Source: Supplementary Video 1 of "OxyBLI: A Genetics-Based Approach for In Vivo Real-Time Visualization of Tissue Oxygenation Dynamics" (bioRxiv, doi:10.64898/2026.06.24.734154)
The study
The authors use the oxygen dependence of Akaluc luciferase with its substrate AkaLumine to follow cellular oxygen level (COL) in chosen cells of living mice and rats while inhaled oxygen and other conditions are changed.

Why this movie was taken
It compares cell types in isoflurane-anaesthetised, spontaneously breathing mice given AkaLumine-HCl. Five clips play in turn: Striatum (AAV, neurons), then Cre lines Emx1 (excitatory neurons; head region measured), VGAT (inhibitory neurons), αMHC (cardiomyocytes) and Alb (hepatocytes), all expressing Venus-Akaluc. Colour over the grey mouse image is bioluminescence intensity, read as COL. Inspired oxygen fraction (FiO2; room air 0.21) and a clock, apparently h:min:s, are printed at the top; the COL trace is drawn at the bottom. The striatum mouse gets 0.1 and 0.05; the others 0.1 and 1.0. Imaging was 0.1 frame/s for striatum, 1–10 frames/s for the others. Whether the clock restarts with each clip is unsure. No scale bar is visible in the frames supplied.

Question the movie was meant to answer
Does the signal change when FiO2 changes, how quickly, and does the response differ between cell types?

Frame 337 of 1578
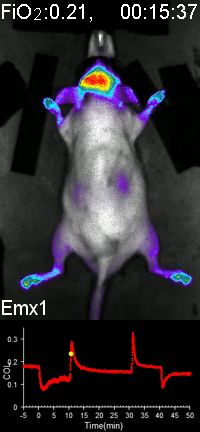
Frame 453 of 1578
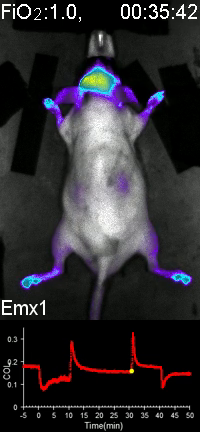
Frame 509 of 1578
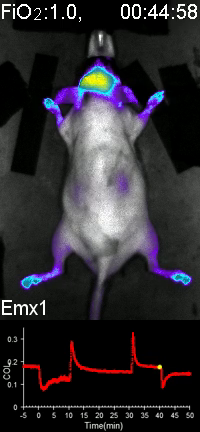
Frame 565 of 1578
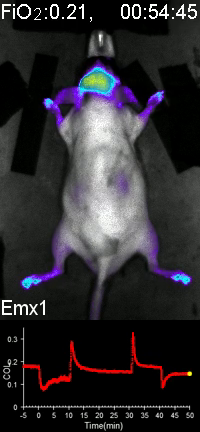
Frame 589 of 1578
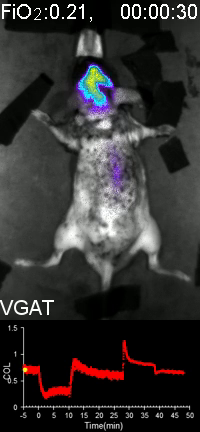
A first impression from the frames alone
Adaptation-like response to pure oxygen: flash on entry, small plateau, mirror-image undershoot on exit. Seen: COL jumps from about 0.157 to 0.33 on pure oxygen, falls to about 0.18 within minutes, then drops to about 0.09 on return to room air before recovering to about 0.147. The undershoot is nearly as deep as the trough in 10% oxygen, although the mouse breathes ordinary air. Hypoxia ended about 20 minutes earlier, so it does not directly explain the flash. Established: hyperoxia constricts vessels and can depress chemoreflex breathing. Inference: a controller of delivery adapts over one to two minutes and takes as long to release, so stopping oxygen causes a real transient brain deficit. A drained substrate or intermediate pool remains possible. VGAT shows the flash but almost no undershoot, so the two phases may have different causes.

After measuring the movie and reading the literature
Brain light flashes, then dips, around pure oxygen
In one anaesthetised mouse, brain reporter light doubled on pure oxygen, settled just above its start, then briefly dropped well below normal when oxygen stopped; the authors already report this, the flash is general but the strong dip is not, and whether either is purely tissue oxygen is untested.

What is untested comes first. Breathing, CO2, flow and an independent oxygen probe were not recorded in this mouse, so the cause of its flash and dip is inferred.

What is seen is solid. In the Emx1 clip the head signal rises from 0.157 to 0.331 on pure oxygen, settles at 0.177, falls to 0.087 on return to air and ends at 0.148. The head pixels follow the curve. Of four clips given pure oxygen, four flash and only Emx1 dips strongly. The source says so, and quantifies it in Fig. 2C with three Emx1 and four VGAT dots for the dip. The first reader's adapting controller of delivery is close to the authors' vasoconstriction account. Novelty is low.

The two transients should be separated. The flash recurs in every step to pure oxygen that I looked at in ventilated animals, Figs 3B, 4D, 5 and 8C. The dip does not: it is slight in the ventilated Emx1 mouse brain (0.95 against 0.97; 0.89 against 0.90), small in the rat of Fig. 4D, and not clear in Figs 5 and 8C. A strong dip therefore belongs to spontaneously breathing Emx1 mice as far as these data go, and a breathing or CO2 contribution cannot be dismissed. VGAT mice, also breathing spontaneously, dip little, so breathing alone is not enough either.

For the flash, an adapting blood supply is the best single reading, about 45%. Three things are awkward for it. In three of three rat figures with a step from hypoxia to oxygen, light collapses while flow stays high. The implanted probe shows no clear flash in two of two rats. Lagging the Emx1 trace by up to one minute still leaves a 1.43-fold flash, so slowness alone is a weak excuse, though damage is possible.

A pool of reporter intermediate consumed by oxygen fits the Emx1 trace slightly better than an adapting gain, with one parameter fewer, and firefly chemistry allows it. The fit is post hoc on one trace. VGAT and the ventilated Emx1 mouse count against it as sole cause. The detached ear shows no dip, but its light in pure oxygen is only about a quarter of its in vivo level in air, so it may not test the pool.

The residue is a caution: dose and fixed-flow controls in neurons are needed before the dip is read as hypoxia or the flash as severe hyperoxia.

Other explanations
(1) Reporter intermediate/substrate pool drained by O2, contributing materially: about 30%. For: a one-pool model fits Emx1 no worse than an adapting-gain model (rms 0.0043 v 0.0065 at 28-50 min; 0.0053 v 0.0074 overall) with one parameter fewer; relaxation is faster at higher O2; probe and CBF mismatches above. Against: VGAT, same enzyme and flash, dips hardly at all; the ventilated Emx1 mouse, same enzyme and cells, also hardly dips; ear shows no dip in any ex vivo trace of Fig. 3D or Supplementary Fig. 2 and no large flash. The ear is a weak control: in Supplementary Fig. 2A its light at 1.0 O2 (about 0.3-0.4) is about a quarter of the in vivo room-air level (about 1.3-1.5), so a pool may never be drained there (inference). (2) Breathing/CO2 or anaesthesia change in a spontaneously breathing mouse as the reason the dip is so large: about 20%. For: the big dip is in a non-ventilated mouse, and ventilated animals show small or no brain dips. Against: non-ventilated VGAT mice dip little; ventilated rat of Fig. 4D still dips somewhat. No breathing data. (3) Cell-type O2 demand or sensitivity, the authors' account: untested; Fig. 2C undershoot has 3 Emx1 dots (about 0.18-0.41) and 4 VGAT dots (about 0.02-0.2), ranges touching, different mice. About 3%. (4) Plot, gain or saturation artefact: about 2%. (5) Slow probe: lags of 0.12, 0.5, 1.0 min leave peak/pre 1.72, 1.55, 1.43 and trough/final 0.72, 0.78, 0.85, so slowness alone should not hide the Emx1 pattern; but the probe rats are other animals and some rats have no clear COL dip, so the probe bears on the flash more than the dip.

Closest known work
Nearest: the source preprint 10.64898/2026.06.24.734154 (opened): same trace, same transients, same cell-type contrast, vascular account. Left as new: only the caution that a reporter pool is not excluded in brain, and that the dip is small or absent in ventilated animals. PMC9580167 (opened, passages): hyperoxia constricts cortical capillaries in slices, but over minutes (calcium peak 4-6 min), slower than the 0.6-min decay; no O2 reporter, no off-response in the passages read. PMC4757408 (opened, passages): firefly luciferase adenylates, then oxidises with O2, products inhibit; a chemical basis for a pool, no O2 steps, not Akaluc. PMC11584996 and PMC12221400: abstract openings only. Anaerobic flash of firefly luciferase on readmitting O2: memory, not checked.

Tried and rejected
Colour index of extremities and kidney in the Emx1 clip: boxes first misplaced, then corrected: hind 64 v 67 and 60 v 61, front 80 v 77 and 116 v 121, i.e. no clear dip; kidney 2.7 v 3.9 but too few index units. Late-window fits show relaxation is not purely exponential. The 28-50 min pool fit left the hypoxia rate unconstrained. Both models were post hoc, on one compressed trace, with no held-out data. My first draft treated dips in ventilated animals as general; Figs 5 and 8C, opened afterwards, do not show clear ones, so that claim is narrowed and the breathing rival raised. The detached ear was first weighed as strong evidence against a pool; Supplementary Fig. 2A weakens it. Nine literature searches returned no paper showing a brain O2 undershoot after normobaric oxygen; title/abstract search only.

